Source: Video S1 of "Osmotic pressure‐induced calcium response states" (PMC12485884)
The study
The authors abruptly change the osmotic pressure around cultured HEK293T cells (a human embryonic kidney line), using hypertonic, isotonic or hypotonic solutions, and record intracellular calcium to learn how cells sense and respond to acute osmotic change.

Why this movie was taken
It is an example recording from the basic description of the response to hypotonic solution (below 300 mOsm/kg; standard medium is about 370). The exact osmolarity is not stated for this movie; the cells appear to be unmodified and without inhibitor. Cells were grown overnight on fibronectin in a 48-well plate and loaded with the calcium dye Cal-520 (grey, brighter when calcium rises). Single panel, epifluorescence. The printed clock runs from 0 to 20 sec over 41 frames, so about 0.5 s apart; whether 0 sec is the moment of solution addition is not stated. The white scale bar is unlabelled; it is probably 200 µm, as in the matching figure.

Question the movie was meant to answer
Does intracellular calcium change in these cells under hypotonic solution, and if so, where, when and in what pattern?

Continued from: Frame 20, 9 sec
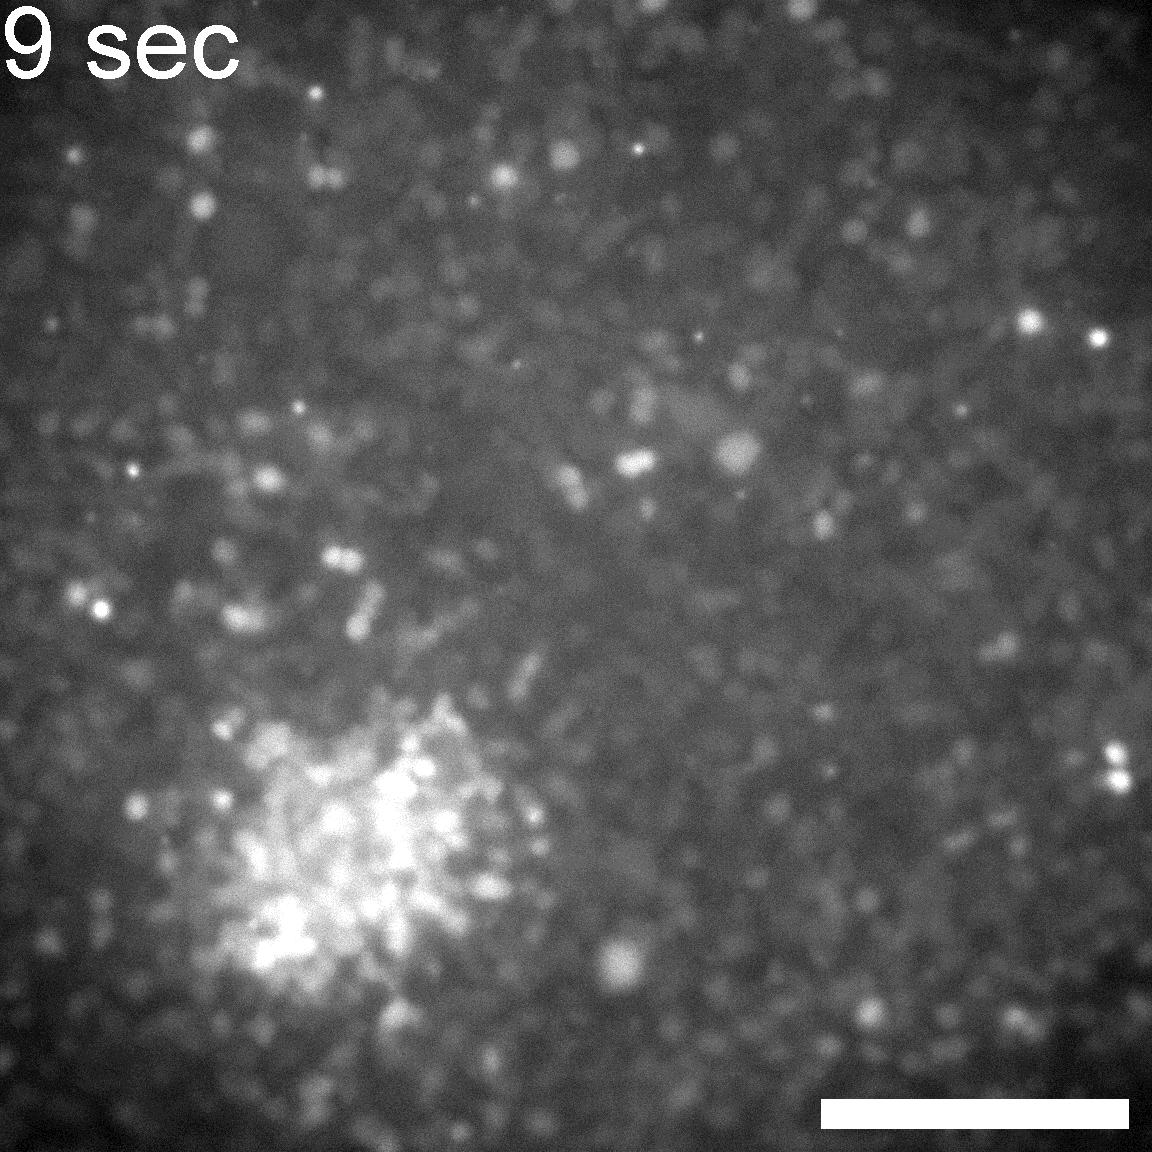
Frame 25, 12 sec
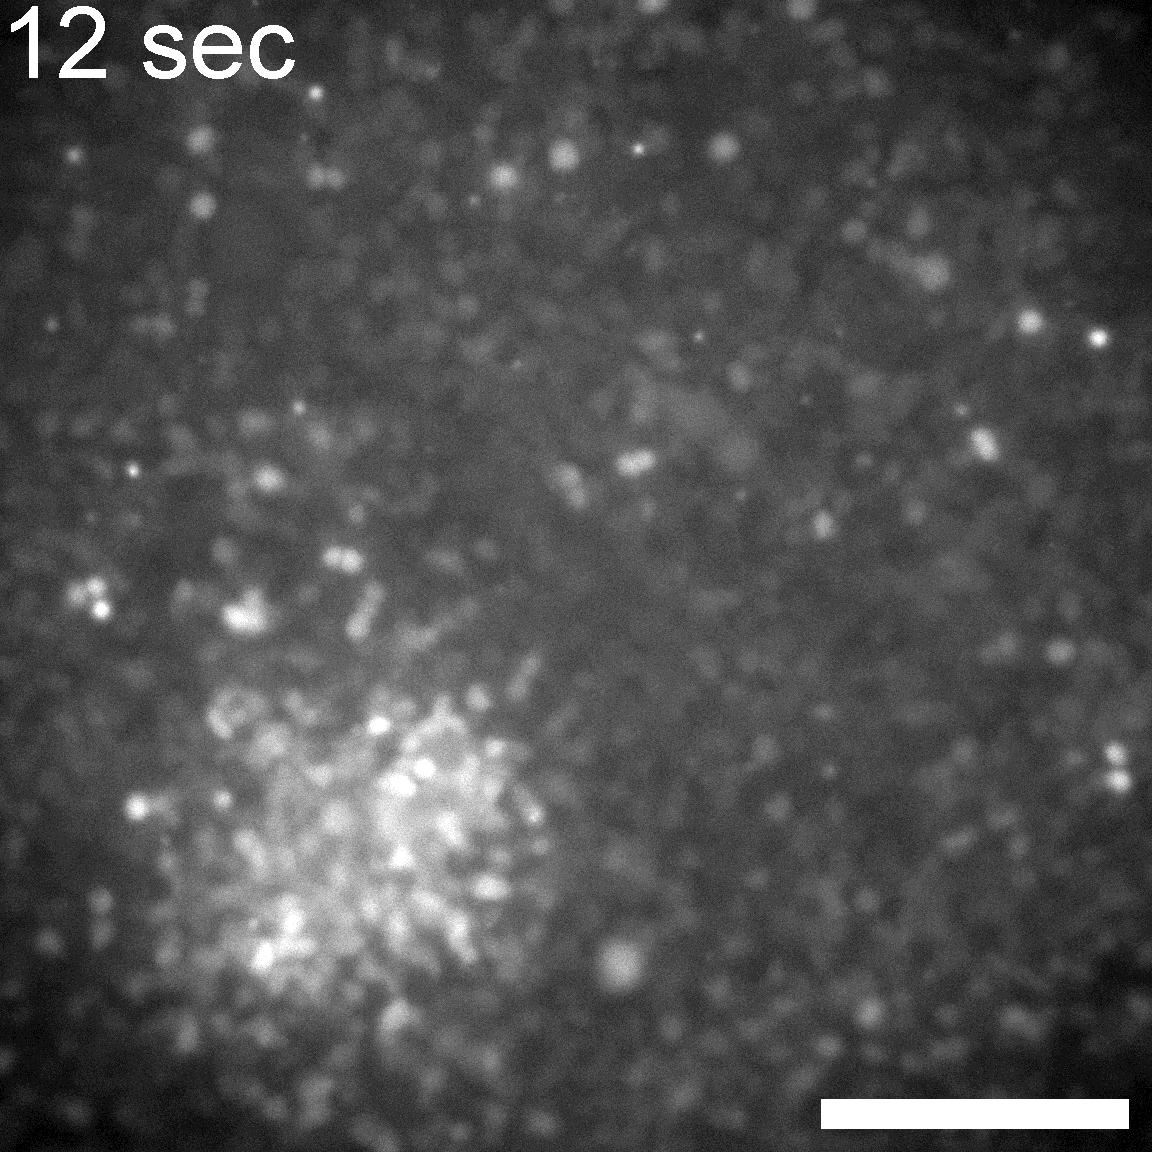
The patch is now spreading and recovering at once: cells in its interior are lowering calcium while a ring of cells at the margin is still switching on. Cal-520 falls steadily across the centre, more than in the surrounding sheet, so clearance through ER and plasma-membrane pumps now probably outpaces release and entry. Many interior cells still remain above rest.

The edge keeps advancing at nearly 10 µm/s, taking the patch to about 260-270 µm across if the bar is 200 µm, though its new margin is dimmer and patchier than its core. On one flank, calcium rises from a single bright spot into a curved group within about 1.5 s, either neighbouring cells joining in or one large cell filling. Another margin cell turns on sharply by 11 sec, and a compact cluster just beyond the edge climbs steadily. Scattered recruitment beside fading early responders fits a weakening messenger such as ATP, though desensitised receptors or a depleted store could also end the central response.

Far away, several cells brighten independently from about 11 sec, while the large central cell returns nearly to baseline. None starts a second patch, and most of the sheet stays at rest.

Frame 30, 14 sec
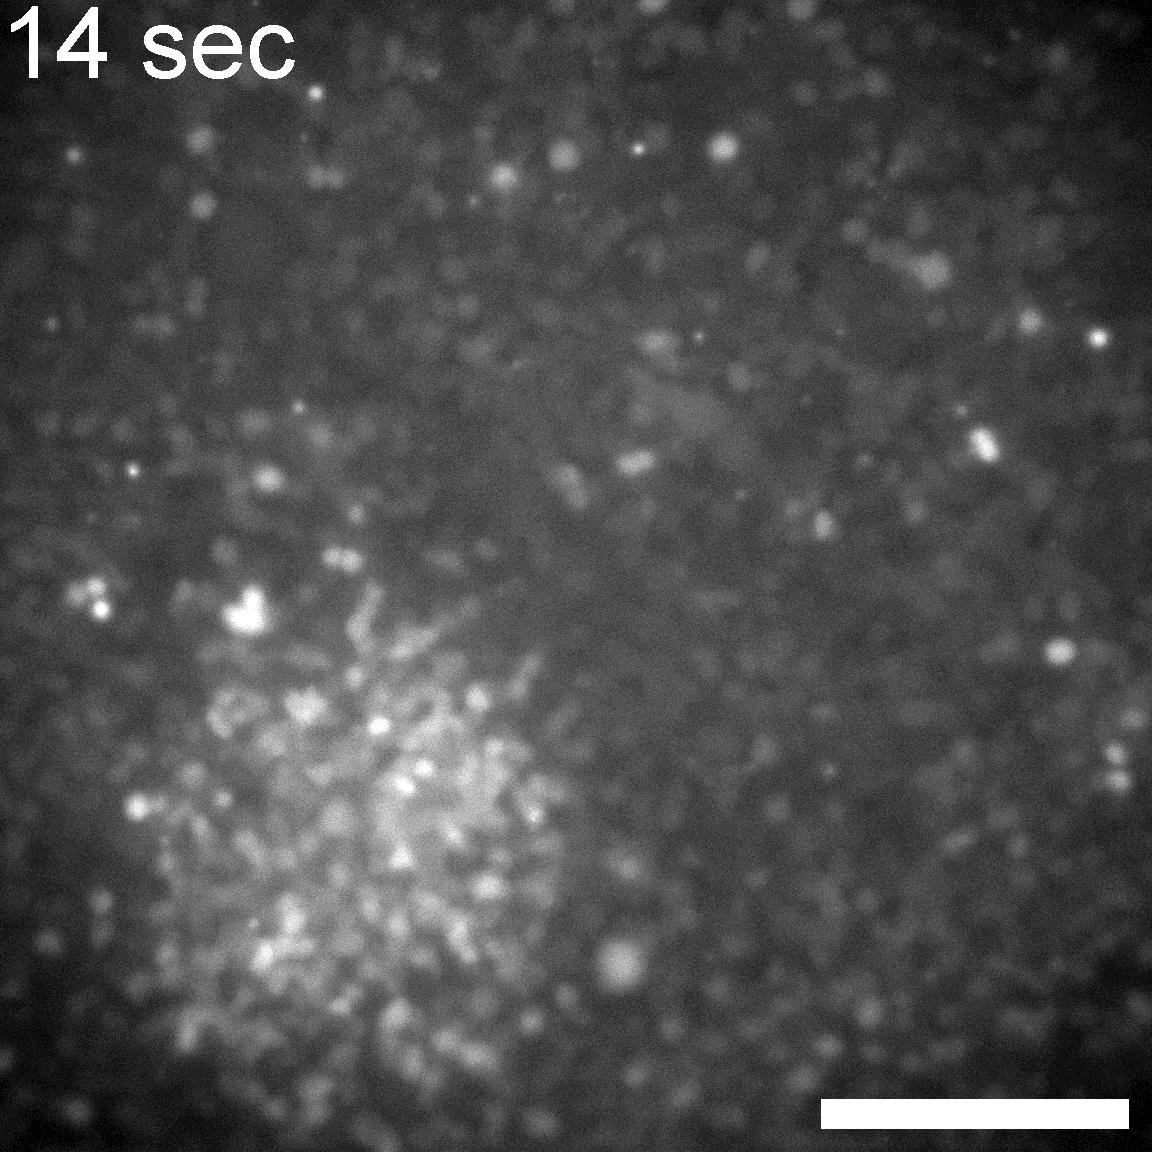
The calcium response behaves like a slow outward wave with recovery behind it: cells in the interior keep clearing calcium while new cells switch on around the margin. Cal-520 falls across the centre and in the bright group near one edge, gradually rather than in one step. Over the same 2 s, a dim fringe of cells rises along one side and many more brighten on the adjacent flank, about 150-170 µm from the centre if the bar is 200 µm. Elongated cells on the opposite side and a compact margin cell also gain calcium.

The patch is now roughly 300 µm across, and its edge has slowed to about 6-7 µm/s. This reach in about 13 s is plausible for small-molecule diffusion such as ATP, although relay by responding cells or gap junctions could contribute.

The compact cluster just outside the patch, which had been climbing since about 8 sec, levels off near its maximum. Far away, a few single cells brighten and others fade without recruiting neighbours, so the sheet still shows no uniform swelling response.

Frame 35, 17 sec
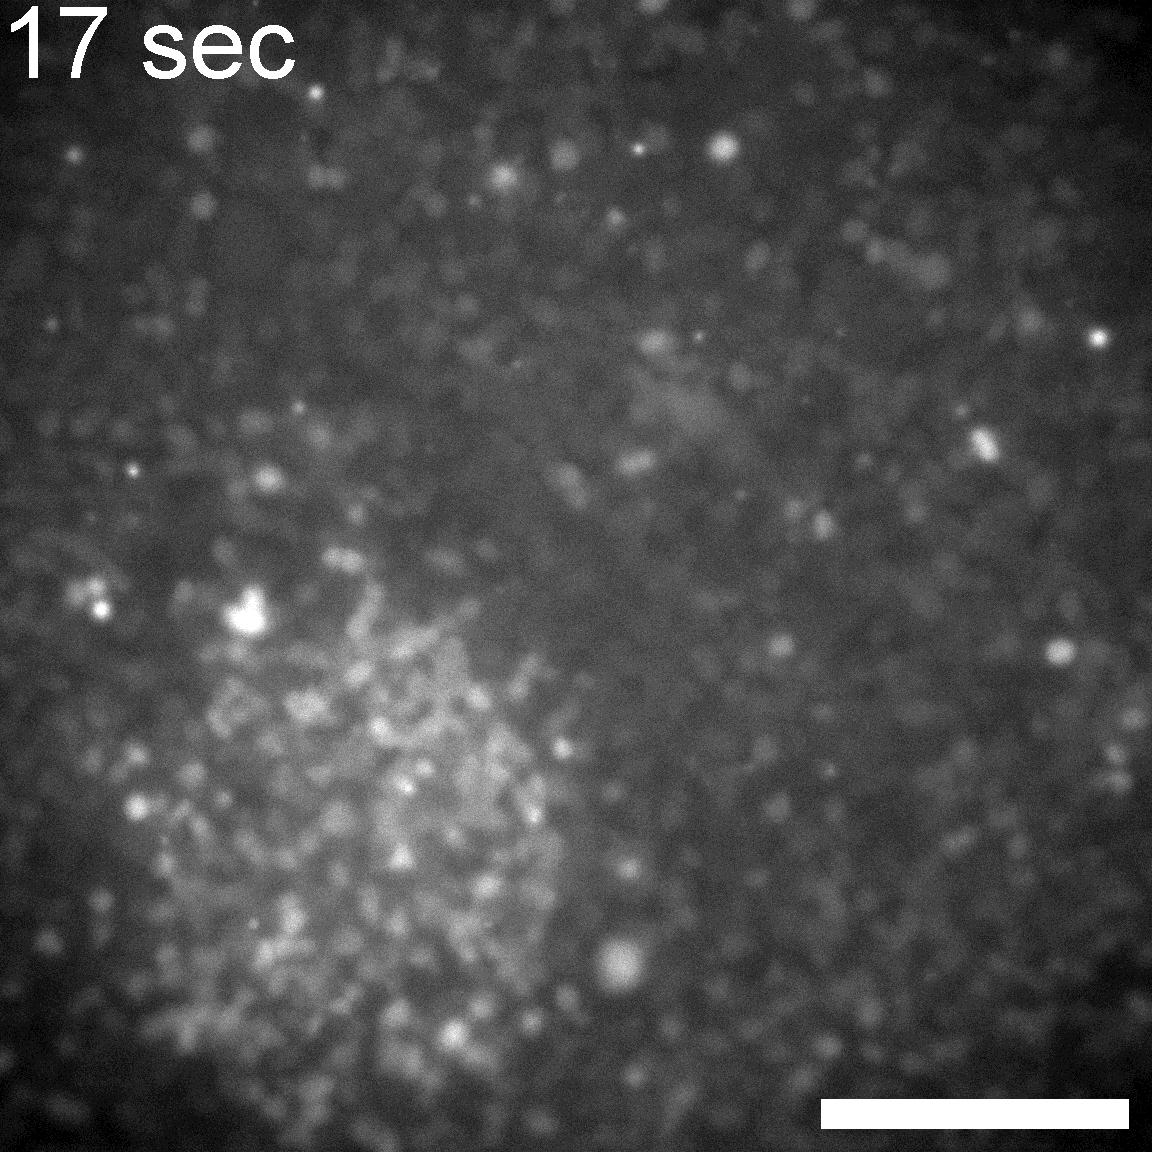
The patch is now mostly recovering, with its edge still creeping outward through a few late responders. Interior cells keep losing Cal-520 signal gradually, and even the brightest early spots fade, consistent with continued calcium clearance into the ER and medium. Meanwhile cells on three separate flanks switch on or brighten between about 15 and 17 sec, all roughly 140-165 µm from the centre if the bar is 200 µm, and an upper margin region fills in. Such similar distances on different sides argue for one weak, outward-moving signal rather than coincidence.

So far, the squared distance of newly responding cells has grown roughly in proportion to time, as diffusion predicts. The implied rate, about 350 µm²/s, is in the range expected for a small molecule such as ATP in water. The estimate depends on the assumed scale and on how far the signal must rise to trip a cell, and relay is not excluded.

The intense cluster just outside the patch stays high, but it peaked late and is at the display ceiling, so its recovery cannot yet be judged. Far away, two cells brighten alone while several others fade; there is still no sheet-wide response.

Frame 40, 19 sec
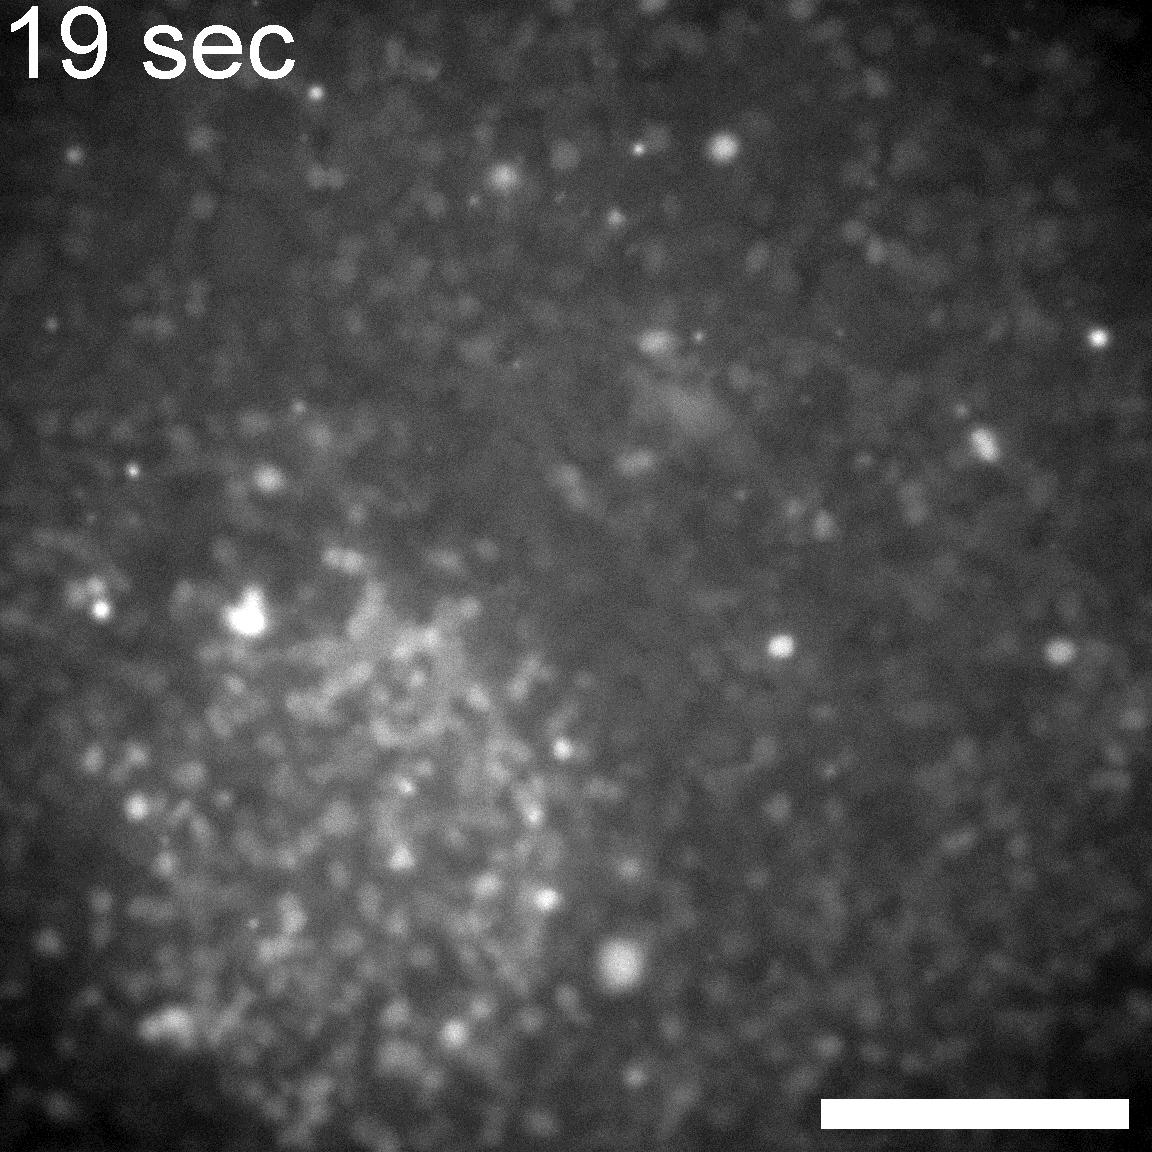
The patch is mainly clearing calcium now, with only a few late activations at its rim. Cal-520 keeps falling gradually across the interior, as expected if pumps outpace release and entry, though much of the patch is still above rest. A compact cell on one flank rises over about 1.5-2 s to become one of the brightest there, and a group on the lower margin also brightens. The compact cell lies among cells that responded earlier, so timing depends on each cell as well as distance. It may need longer to build IP3 to the release threshold.

The outline hardly expands, although a few cells about 175 µm from the centre (if the bar is 200 µm) begin to rise dimly beyond it. Diffusion would predict only about 10 µm of growth in this interval, roughly a cell width, so this does not test the ATP idea. The intense cluster outside the patch remains high.

Far from the patch, a dim cell rises sharply between 17 and 18 sec and stays bright without recruiting its neighbours, while others fade. Its isolation well beyond the rim suggests an independent transient.

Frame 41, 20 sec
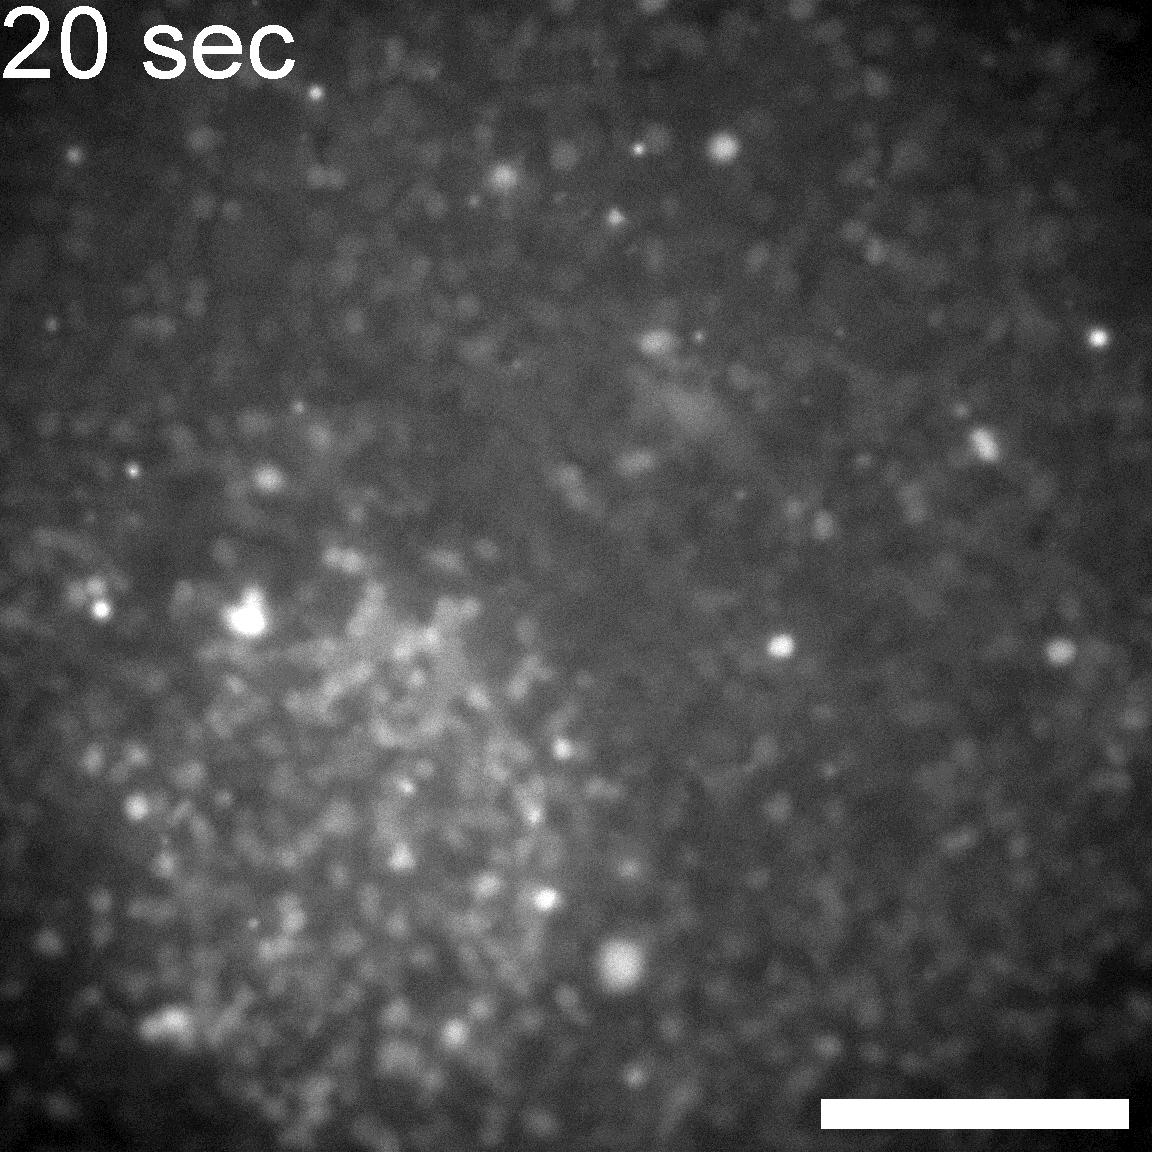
The calcium response changes only slightly over this last step: the interior loses a little more Cal-520 signal, at about the same slow pace as in the preceding second, and many cells remain above rest. Recruitment has not quite stopped. On the upper flank, a forked margin cell gains signal and a dim cell just outside it becomes visible, about 190 µm from the centre if the bar is 200 µm, as expected if a weak messenger, probably ATP, is still reaching cells at the rim. The compact late responder is still rising slightly, the intense cluster outside the patch stays high, and no second patch has formed.

Over the 20 s, then, calcium rises mainly as one local patch that spreads outward and slows as its centre recovers, plus scattered single-cell transients, while most of the sheet stays at rest. Swelling may have triggered it by injuring or stretching one cell enough to release ATP. Without the time of solution addition or an isotonic comparison, this movie alone cannot show that.

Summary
HEK293T cells keep cytosolic calcium low by pumping it into the ER and medium, so release or entry gives a fast signal. Most of the sheet is at rest at 0 sec. From about 1 sec, calcium rises in cells around one bright, compact body, which fades as they respond and no longer stands out by 5 sec. The response spreads near-radially. If the bar is 200 µm, its edge moves at about 15 µm/s between 2 and 5 sec, near 10 µm/s until about 12 sec, and more slowly after that; the patch is about 160-170 µm across at 7 sec and 300 µm or slightly more late in the movie. The innermost cells start to dim by about 7-9 sec, and the fall is broad by 12 sec, while margin cells still switch on, making a slow outward wave with recovery behind it. By 20 sec many patch cells remain above rest. This pattern fits a diffusing messenger, probably ATP from a damaged cell acting through IP3; HEK293 cells do answer ATP through P2Y receptors [PMC5640625]. Neither ATP nor IP3 was measured, and gap-junction relay remains possible. Elsewhere, single cells and pairs fire independently, without starting a second patch.

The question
Partly answered. Calcium does change in cells under hypotonic solution: one local, multicellular wave starts at about 1 sec, spreads by 7 and 9 sec, and recovers centrally while its rim stays active at 17 and 20 sec. Scattered single-cell transients occur alongside it, and most of the sheet never responds visibly, so there is no uniform swelling response within 20 sec. The global brightening near 9 sec affects cells and dim areas alike and is probably an illumination, stray-light or display change. The movie cannot show that hypotonicity caused the wave, because the time of addition is unknown and there is no isotonic comparison. It also cannot separate calcium entry from store release; in COS-7 cells, hypotonic calcium rises come mostly from IP3-dependent stores [PMC6755523].

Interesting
1. The bright body at the wave's origin fades as its neighbours respond. It may be a cell that ruptured and leaked ATP, as single fragile lung epithelial cells do in hypotonic shock [PMC8307140] (moderate to low confidence; its own transient could also end, and several other bright round cells fade more slowly without starting a wave). Propidium iodide uptake, single-cell laser lysis, and apyrase or P2Y blockers would test this.

2. The squared distance of responding cells grows roughly with time, at about 350 µm²/s if the bar is 200 µm, a rate plausible for ATP diffusion, and the patch stays fairly centred on its origin. This suggests spread through nearly still fluid (moderate confidence in the pattern, low in the messenger). Gentle flow should skew an extracellular signal; gap-junction blockers should slow a relay.

3. Recovery follows the order of activation: by 20 sec, cells within about 40 µm of the origin typically keep about a quarter of their peak rise, those near 100 µm roughly half, and rim cells nearly all. The intense cluster near the upper rim also stays high, but it peaked late and is at the display ceiling, so abnormal clearance cannot be inferred. Each cell may therefore run a similar transient started at a different time (moderate confidence). Longer, unsaturated recordings would test this, and calcium-free medium or store depletion would show what sustains the late phase.

